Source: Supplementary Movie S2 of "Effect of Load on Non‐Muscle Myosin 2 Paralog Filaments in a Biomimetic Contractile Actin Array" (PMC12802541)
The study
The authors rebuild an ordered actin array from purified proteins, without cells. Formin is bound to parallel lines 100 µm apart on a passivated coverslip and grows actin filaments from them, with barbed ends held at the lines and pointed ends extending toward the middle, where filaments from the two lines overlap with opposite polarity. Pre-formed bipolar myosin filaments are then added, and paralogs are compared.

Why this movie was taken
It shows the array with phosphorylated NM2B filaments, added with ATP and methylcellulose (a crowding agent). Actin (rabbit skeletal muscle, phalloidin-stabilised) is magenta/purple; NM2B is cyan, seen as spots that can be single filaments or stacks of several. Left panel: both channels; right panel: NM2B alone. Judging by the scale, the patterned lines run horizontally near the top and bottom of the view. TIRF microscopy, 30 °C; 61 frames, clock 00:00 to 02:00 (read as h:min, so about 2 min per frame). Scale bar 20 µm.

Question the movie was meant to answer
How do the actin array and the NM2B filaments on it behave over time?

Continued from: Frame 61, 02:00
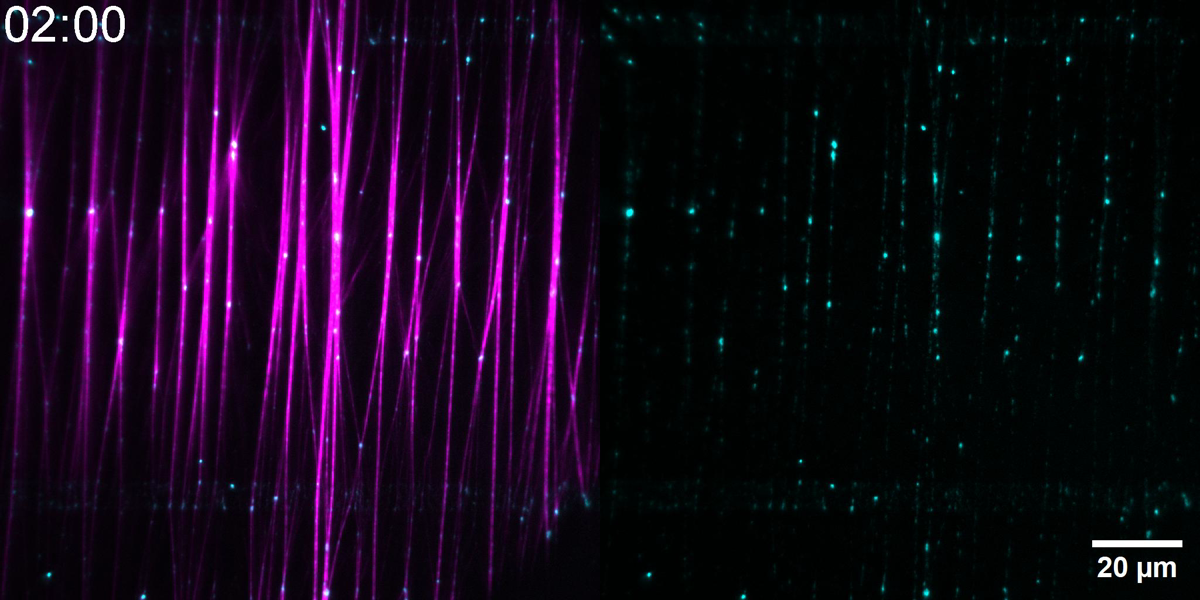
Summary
Formin anchors actin barbed ends at two lines, so filaments overlap with opposite polarity between them. Phosphorylated NM2B filaments, powered by ATP, can pull on both sets. At 00:00 actin is a loose lawn, curved near the lines, with a few long bundles and many fine NM2B spots. By 00:16 it is gathering into straight, parallel bundles, through some mix of flow from the added solution, motor pulling and methylcellulose crowding. Motion then has two phases. Until about 00:32 most NM2B clusters creep toward the upper line, and some reach a line and park there. From about 00:48 upper-half clusters turn back and clusters converge from both sides, typically at 3–6 nm/s and up to about 12 nm/s, on a site that differs between bundles. Actin follows: from 00:48 to 02:00 it thins by about a third or more just inside both lines and increases by about a quarter in the middle. NM2B coarsens through landing (00:08, 00:46, 01:18) and coalescence (01:04–01:56). Convergence continues at 02:00.

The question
The movie answers this largely: a loose lawn becomes discrete, straight bundles that last two hours, while NM2B becomes fewer, brighter clusters that draw together. The bundles contract internally; the lines do not approach each other. That actin accumulates in the middle, while its total in the gap falls only slightly, shows that clusters are not just walking on fixed tracks. How much they walk and how much they ride remains open, because individual filaments and their polarity are not visible. The companion movies help. Before myosin, actin growing in methylcellulose is bundled but looped. With NM2A, most of the gap is emptied and actin piles up at the lines by 00:38, so persistence of the bundles depends on the motor. None is a two-hour motor-free control, so crowding and flow cannot be separated from NM2B in the straightening, and tension is not measured. Bleaching or detachment may contribute to the loss of fine spots.

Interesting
1. NM2B forms faint, spotted bands along both lines, hardly visible at 00:00 and growing from about 00:16. More than a dozen clusters can be followed to a line, from inside or outside the gap, where they stop. This fits walking to anchored barbed ends; in other work NM2B in methylcellulose collects at filament ends [PMC5829915]. Some spots land directly on the line, so sticking to the pattern also occurs. Test with ATP-free or unphosphorylated NM2B, and with formin lines lacking actin.

2. Nearly all motion is several times slower than the 43 nm/s of unloaded NM2B filaments [PMC5829915], and lower-half clusters move away from the nearest barbed ends. Loaded motors carried on sliding actin would explain both. I am confident of the direction and speed, less of the mechanism. Why upper-half clusters reverse near 00:32–00:48 is unknown; fading flow or bundles becoming connected could do it. Track sparsely labelled actin with marked barbed ends alongside NM2B.

3. Bundles taper and fade toward the lines while their middles brighten, most clearly left of centre (01:36–02:00). Filaments may be sliding off, severed, or losing their formin anchor. NM2B parked on the lower line stays sharp, so defocus is an unlikely full explanation, but actin could lift locally. Test with confocal imaging, labelled formin, or by cutting one end with a laser.

